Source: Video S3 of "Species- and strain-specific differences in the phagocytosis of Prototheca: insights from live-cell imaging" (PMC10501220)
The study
The authors put Prototheca, colourless algae that infect cattle and humans, together with cultured macrophages and film them, comparing algal species and strains and several kinds of macrophage.

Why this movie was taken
It is part of the tests on human cells. By its caption, it shows human monocyte-derived macrophages with P. bovis strain HP40, from a case of bovine mastitis; the methods give one alga per macrophage, ×20 objective, 37°C. Single panel: transmitted light in grey, with LysoTracker Red (LTR) in red. The authors use an LTR halo around an internalised alga as a sign of early phagosome maturation. The printed clock runs from 00:00:00 to 01:00:00. The 121 frames imply about 30 s per frame, although the methods say one image per minute for human cells, so the interval, and to a lesser degree the cell type, is not fully certain. Scale bar 20 µm.

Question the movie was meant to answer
What happens between human macrophages and P. bovis during the first hour together, and when and where does the LTR signal change?

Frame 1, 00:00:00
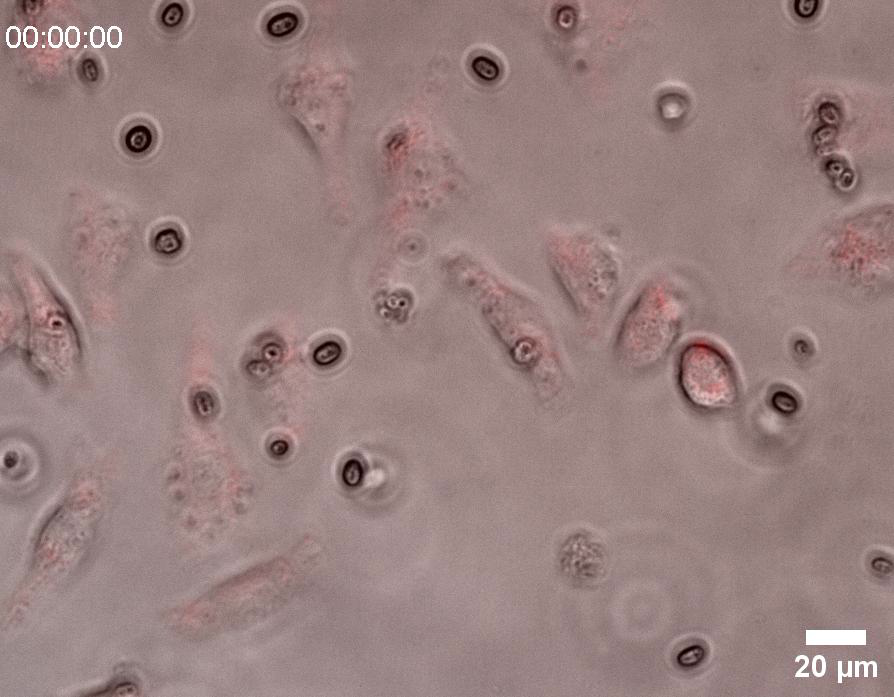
Human macrophages are meeting *P. bovis* here, and the film tests whether they catch, engulf and begin to process it. Normally a macrophage binds a particle through surface receptors, drives actin-rich membrane around it and seals it into a phagosome. That phagosome then acidifies as proton pumps arrive and it fuses with endosomes and lysosomes. LysoTracker Red accumulates in acidic compartments, so a ring of it around an alga would report a maturing phagosome. The target is demanding: a walled cell roughly 7–10 µm long, a large meal for a macrophage some 30–40 µm long.

At time zero the macrophages are mostly spread or elongated, and their LTR is granular and scattered, as expected of resting endosomes and lysosomes. One compact, rounded cell has stronger LTR along one edge, perhaps because its acidic vesicles are packed into a thicker body. Many algae lie free between cells, but several already overlap macrophages, including one on the long central cell, and a lobed algal cluster touches the trailing tip of an upper macrophage, so contact began before filming. Transmitted light alone cannot say whether these are bound or inside. I see no clear LTR halo, though a dark body in one upper macrophage coincides with LTR. The granular, mulberry-like sphere is possibly a sporangium full of daughter cells.

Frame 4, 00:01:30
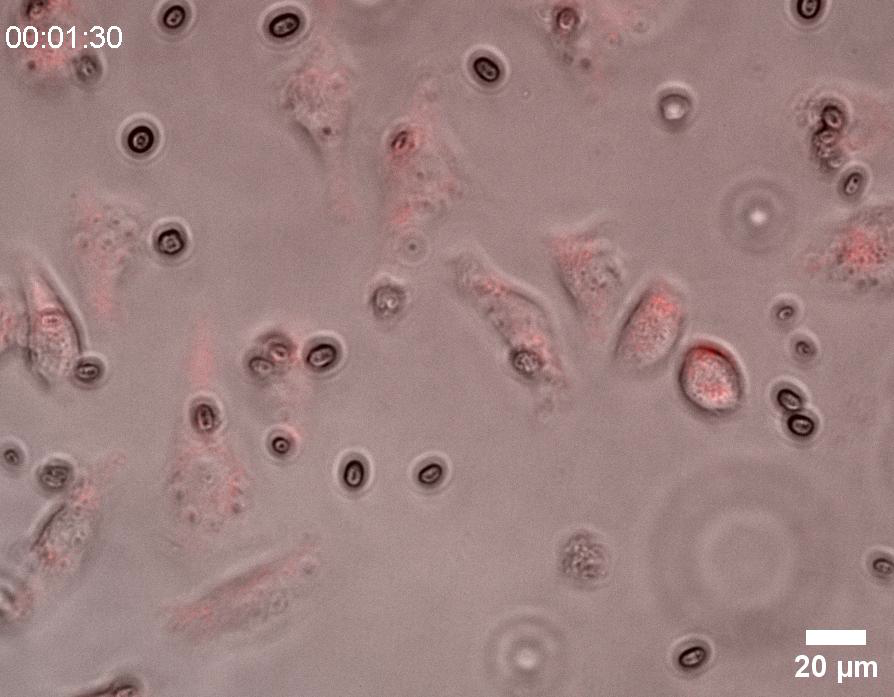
The macrophages are gaining prey while some begin to process algae they already hold. Algae are still settling: defocused bodies come into focus on the substrate, and one lands against the edge of the leftmost macrophage in the last 30 s. These arrivals reflect sedimentation rather than chasing.

In that same macrophage, LTR now forms a small outline around the alga already overlapping it. This suggests an internalised alga in an acidifying phagosome, probably sealed before filming. The dark body in the upper macrophage now reads as an oval alga edged by LTR, a second candidate, though LTR looks slightly brighter generally.

Another macrophage draws an alga about 4–5 µm along its narrow extension toward its cell body, mostly in the first minute. The alga has no clear LTR halo, so it may still be surface-bound and carried by rearward actin flow, although transport inside is possible. Elsewhere one alga separates from a cluster on an upper macrophage, so not every contact is firm.

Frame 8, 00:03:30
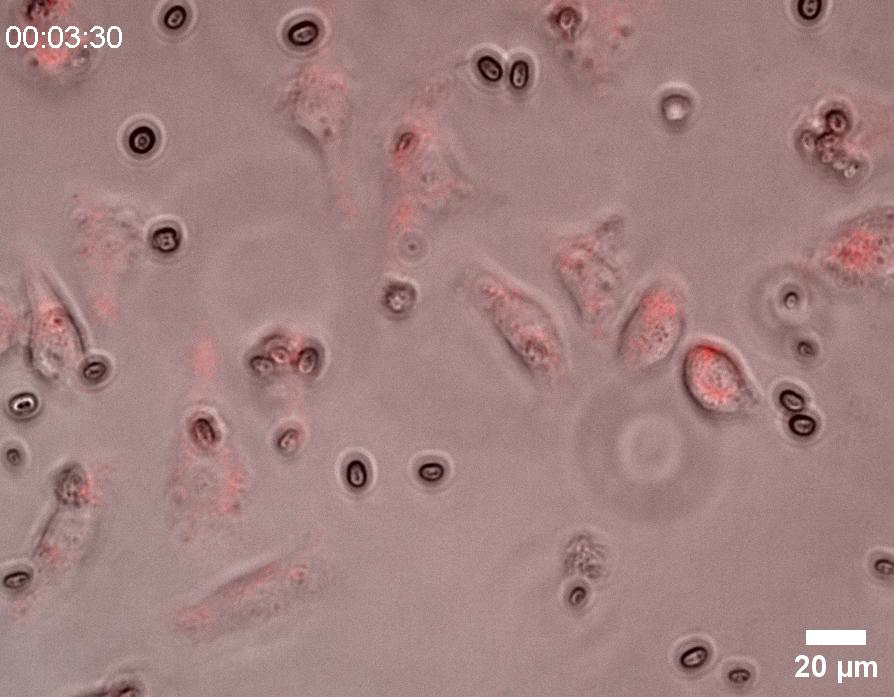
The macrophages have moved from contact to active capture, and several now draw algae against or into themselves at once. In the long central cell, the alga at its end loses its dark rim and bright halo around 02:00–02:30 and becomes hard to tell from cytoplasm, while the cell's ragged tip draws in. That fits engulfment, probably by actin-driven membrane closing over the alga, though focus could contribute. No LTR halo has formed there, as expected if acidification lags behind sealing.

The macrophage holding the cluster pulls another alga in by about 4–5 µm, mostly by 02:30, with LTR beside it. The alga on the narrow extension travels a further 5 µm or so toward the cell body and now carries faint LTR, making an internal position more plausible. At lower left, a granular algal body shifts onto a macrophage's tip, where LTR gathers on one side, possibly lysosomes moving toward the contact. The compact macrophage extends a pointed protrusion toward an algal pair, perhaps probing, without reaching it.

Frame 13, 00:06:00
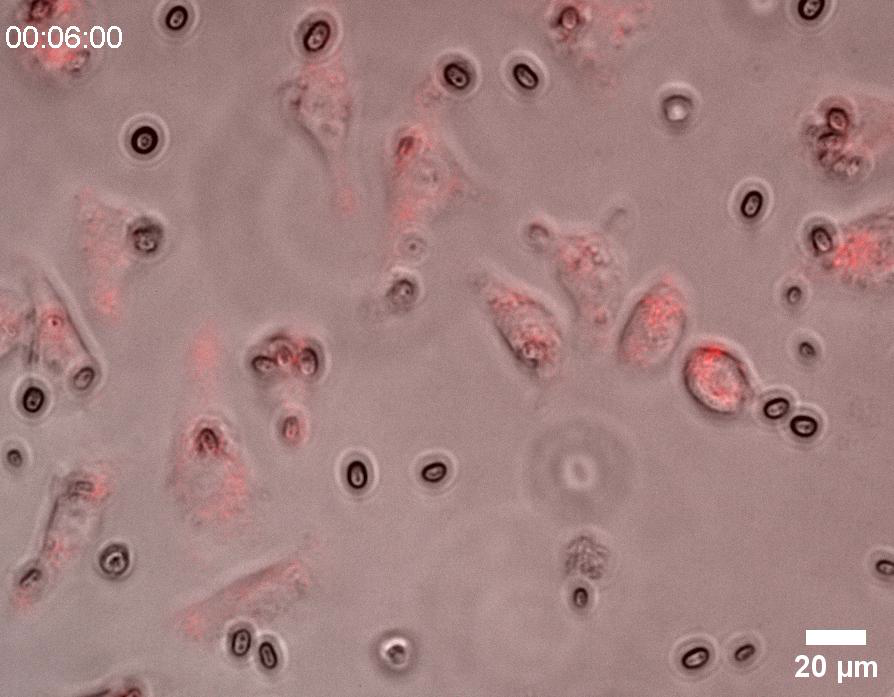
The macrophages are actively reeling in prey while LTR brightens in every cell, with or without an alga. The compact cell's pointed protrusion has reached its algal pair and drawn the nearer alga about 6 µm inward while its partner stays put. That supports adhesion and traction rather than drift. An upper macrophage likewise seems to separate another pair, with one alga moving steadily about 12 µm to the cell's narrow extension.

Along the left side, three macrophages each bring an edge-bound alga onto or into themselves, and these algae lose their dark rims and bright halos. Engulfment is the likely reason, though sealing cannot be seen.

LTR is now stronger around the alga on the narrow extension and near the alga in the long central cell. However, the oval macrophage beside the compact one has no visible alga and also brightens, so dye still loading into the cells, helped perhaps by a focus shift, could explain much of this. Acidification of these phagosomes remains possible but unproven, and neither shows a complete ring. A neighbouring macrophage extends a knobbed protrusion where no alga is evident, probably exploratory. Algae continue to settle, supplying new targets.

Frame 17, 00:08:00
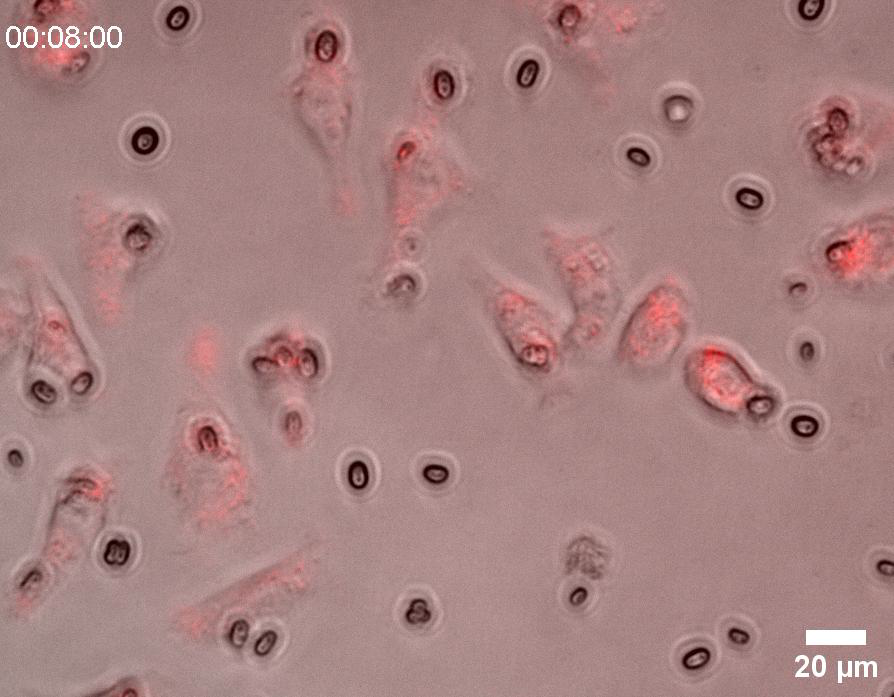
The macrophages are now completing several captures, with apparent engulfment following traction within a minute or so. The compact macrophage reshapes into a taper toward its prey and draws the nearer alga about 5 µm inward, mostly after 07:00. By 08:00 that alga has lost its dark rim and bright halo, suggesting actin-driven membrane is wrapping it, while its partner stays outside. An upper-left macrophage draws an alga about 4–5 µm into its tip, and its edge rises around the alga by 08:00. At far right, another macrophage turns its edge-bound alga and pulls it about 7 µm into its LTR-rich region. LTR beside it may be lysosomes already there, so this is not yet evidence of acidification.

The alga in the long central cell reappears as a distinct oval edged by LTR, and the upper macrophage's candidate carries a stronger LTR outline. Both fit acidifying phagosomes, but LTR is rising in alga-free cytoplasm too, so position says more than brightness.

The neighbouring macrophage withdraws its knobbed protrusions and extends its opposite end, supporting transient exploration. Newly settled algal clusters with several lobes are probably daughter cells still attached, not divisions seen here.

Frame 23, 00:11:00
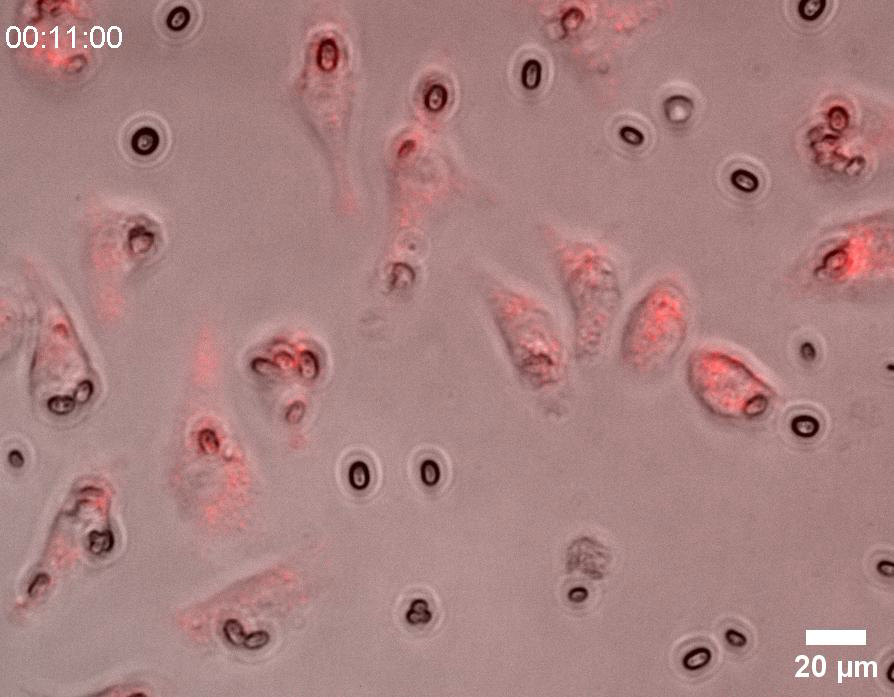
The macrophages are taking second and third prey while the first are still being processed, so one meal does not block the next. The compact macrophage draws its alga inside its own outline by about 09:30, completing the capture begun with its pointed protrusion, while the partner stays free. The far-right macrophage reels in a small alga about 10 µm, mostly between 09:00 and 09:30, and extends around both its prey. At lower left, one macrophage pulls a lobed algal cluster in by about 6 µm, and another gathers a pair that soon loses its bright halos. Actin-driven wrapping is likely, though sealing is not resolved.

The upper-left macrophage gives the clearest early halo. Its alga, taken at the tip around 08:00, has LTR on all sides by about 10:30, while the cell's own body stays dim. That lag of 2–3 min fits prompt acidification, perhaps aided by lysosomes delivered to the closing cup. LTR also hugs the far-right macrophage's first alga more closely, but that cell is bright throughout. The long central cell's alga stays LTR-associated but blurs again, so its outline depends partly on focus. It also makes a brief knobbed side protrusion, gone by 10:00, probably ruffling.

Some untouched algae also drift, so movement alone does not prove traction.

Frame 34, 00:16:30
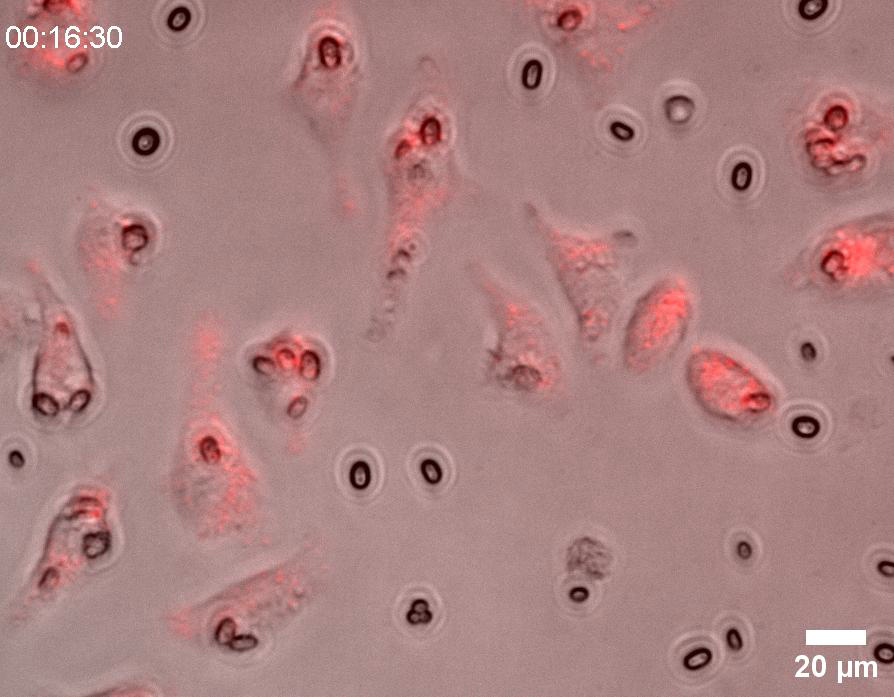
The macrophages are shifting from capture toward phagosome maturation. The clearest case is the compact macrophage: its alga, inside the cell's outline since about 09:30, had LTR mainly on one side but is outlined by it at 16:30. LTR in the alga-free oval macrophage also rises, but only by about a third, so the alga's gain is mostly local. That lag of roughly 7 min fits acidification and lysosome fusion following closure, although sealing itself is unseen. For comparison, yeasts in mouse macrophages gained LTR halos a median of 2–4 min after engulfment (PMC9589029). The macrophage holding the upper-right algal group also gains LTR around several algae. The compact cell's neighbouring free alga remains uncaptured.

Uptake continues elsewhere. One upper macrophage pulls an alga about 12 µm from its tip into its body, where LTR gathers beside it. At its opposite, trailing end the lobed cluster it had been touching loses its rim by 12:00, and dark pieces then lie along its tail. At lower left, an alga at a cell's tip moves inward about 5 µm.

The long central cell throws out knobbed protrusions around 13:00–15:30, then partly withdraws them, beside the alga it already holds; its neighbour broadens its front and raises a curled edge. Both resemble actin-driven ruffling. Free algae turn in place, so rotation alone does not indicate handling.

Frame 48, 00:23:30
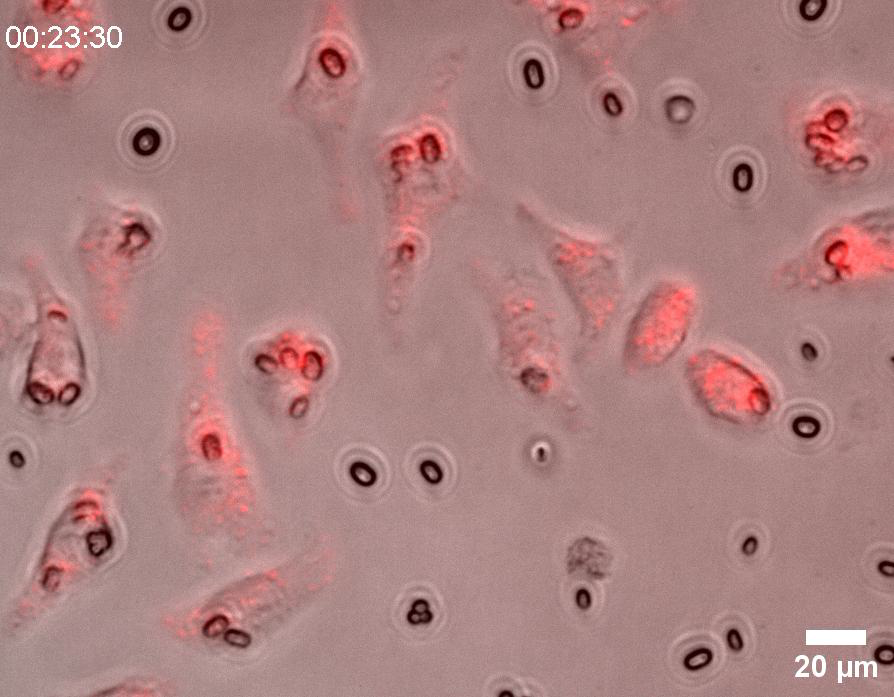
The macrophages are now mainly processing prey, and LTR gathers more closely around algae in several cells at once. It strengthens around the compact and far-right macrophages' algae and in the upper-right group, and newly outlines one alga of the lower macrophage's pair while its partner stays mostly unlabelled. The alga-free oval macrophage's LTR is levelling off, so dye loading explains less of these gains than before. Phagosomes in one cell therefore probably mature on separate schedules set by when each closed, with acidification and lysosome fusion supplying the signal.

An algal body held by the macrophage above the leftmost cell changes abruptly. Between 20:30 and 21:00 its closed round wall opens on one side and a pale second compartment extends toward the cell's interior. This could be a sporangium wall splitting or attached daughter cells parting; a sudden tumble is possible.

The ruffling central macrophage withdraws its curled edge after about 20:00, and the alga it has held since the start is again a compact dark body with only modest LTR. Its neighbour's knobbed protrusions also retract.

A rimmed, still-external alga moves about 9 µm toward an upper macrophage, fastest before 19:00, while nearby algae stay put. Traction by a thin process is possible, but contact is unclear.

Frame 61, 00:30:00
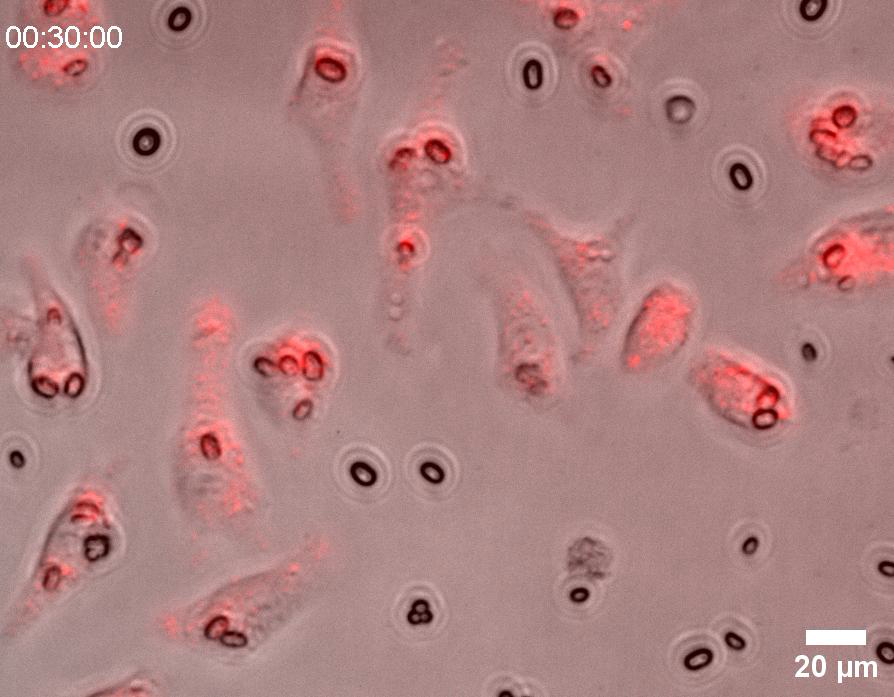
The macrophages are still able to capture prey while earlier phagosomes mature. The compact macrophage finally takes the partner alga left outside since its first capture. That alga tips end-on at the cell edge by 25:00, is pulled in mostly before 27:00, about 12 µm in all, and then loses its outer halo. This suggests adhesion, actin-driven traction and wrapping, though sealing is unseen. At 30:00 it lies beside the LTR-rimmed first alga without a clear ring of its own, as expected if each phagosome matures on its own clock.

The rimmed alga near the upper macrophage moves another 10 µm inward and now carries LTR, strengthening the case for traction and probable uptake. In the upper central macrophage's tail, LTR at the engulfed cluster nearly doubles.

The ruffling central macrophage meets a small, apparently newly settled alga by 24:30, draws it against its first alga by 27:00, and retracts its knobbed tail. LTR remains modest there. Its neighbour briefly extends a knobbed process, probably exploratory. In the leftmost macrophage, LTR collects from about 24:00 in a band against the cell-facing sides of the two lower algae. This is a partial signal more than 10 min after they reached the cell, while the lobed cluster at lower left still lacks any halo.

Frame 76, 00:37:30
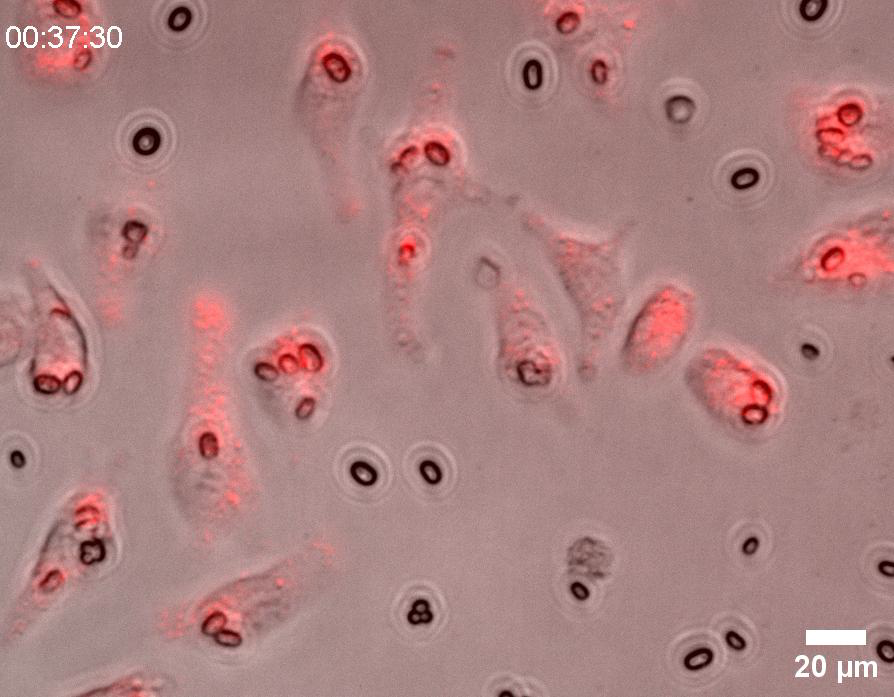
The macrophages are now mostly maturing phagosomes rather than capturing prey. In the compact macrophage, the partner alga taken in around 27:00 has LTR against the side facing the first alga, strengthening slowly to 37:30, while its outer side stays weak. Acidic vesicles are probably reaching it, but its neighbour's signal overlaps, so its own lag cannot be timed well. In the upper-right group, LTR also hugs the outermost alga more closely. The leftmost macrophage's two lower algae brighten further, with LTR now along most of their rims; these phagosomes appear to acidify late, nearly half an hour after contact. The cluster in the upper central macrophage's tail also reaches strong LTR.

Maturation stays uneven. The lobed cluster at lower left still lacks a halo after long contact, so it may be unsealed or in a poorly acidified phagosome. Above the leftmost cell, LTR weakens by about a third around the two-lobed algal body, which could mean lost acidity, moving vesicles or a focus change.

The ruffling macrophage's two algae now show a lobed, walled outline; LTR there remains modest. A pale, angular body appears at that cell's opposite end, either a new arrival or a protrusion. Nearby free algae remain untouched.

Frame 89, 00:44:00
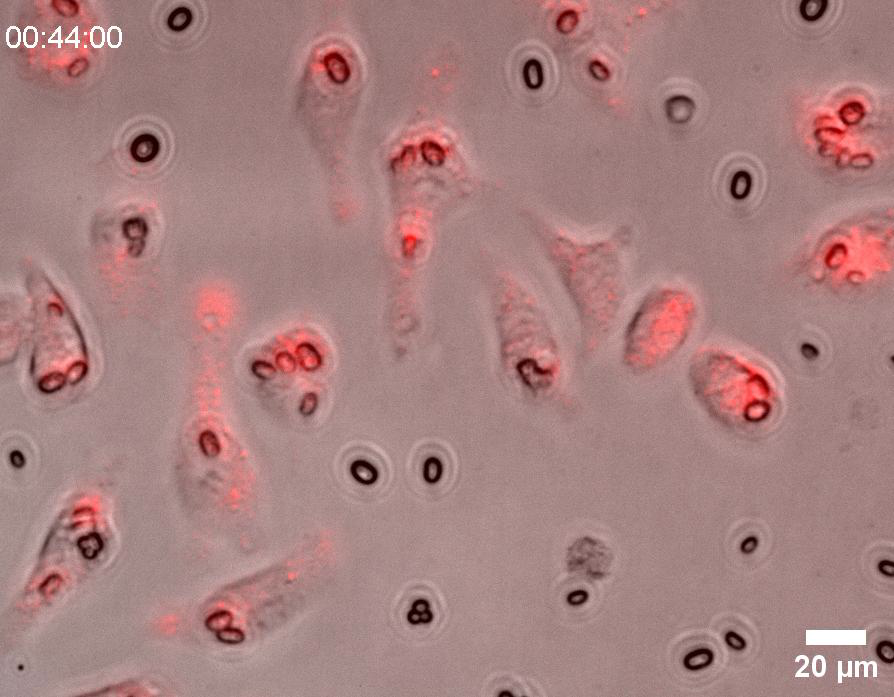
The macrophages captured no new algae here; they are mostly holding and processing prey. In the compact macrophage, LTR concentrates beside the first alga and against the partner, even though whole-cell LTR dips slightly across the field around 41:00, a dip shared with the background and so probably an imaging effect. This fits acidic vesicles gathering at, and perhaps fusing with, both phagosomes. The far-right cell rounds up with LTR clustered beside its two algae. The lobed cluster at lower left turns but still lacks a halo, and the ruffling macrophage's algae change outline with only modest LTR along one side, so maturation remains uneven.

The pale body at that cell's opposite end becomes knobbed at 38:30 and soon shrinks away, so it was a transient protrusion rather than a new alga. Nearby cells also withdraw thin processes, and the cell with the two-lobed body pulls in its LTR-bearing tail.

In one elongated macrophage, a rounded fold outlines part of the LTR-rich tip at 41:30; a round, LTR-poor spot about 5 µm wide follows by 42:00 and persists to 44:00. No alga arrived there, so the cell probably closed a ruffle around fluid to form a macropinosome.

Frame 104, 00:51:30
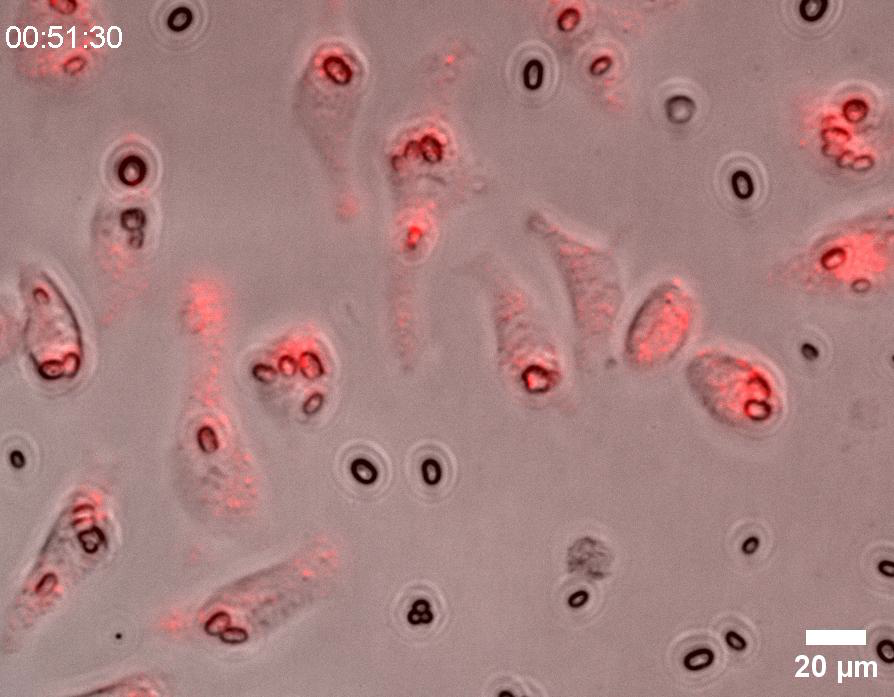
The macrophages are still recruiting prey while slow phagosomes catch up. The cell with the two-lobed body draws in a free alga about 9 µm, fairly steadily. Faint LTR bridges the gap early and overlaps the alga by 50:00, so a thin process carrying acidic vesicles probably holds it and pulls by actin-driven retraction. The alga keeps its dark rim and bright halo, so this LTR is not yet evidence of engulfment or phagosome acidification.

In the ruffling macrophage, LTR at its two algae is flat until about 46:00, then nearly doubles by 51:00 and outlines the body as it becomes compact. That fits late acidification and lysosome fusion, about 19 min after the second alga was drawn in and more than 40 min after the first; the two overlap too closely to say which phagosome brightened. The leftmost macrophage's lower algae hold the LTR they already had; the lobed cluster still lacks a halo.

The far-right cell spreads again, so its rounding was reversible. The LTR-poor spot disappears by 46:30, so any vacuole was transient. A neighbouring cell extends a knobbed, probably exploratory process.

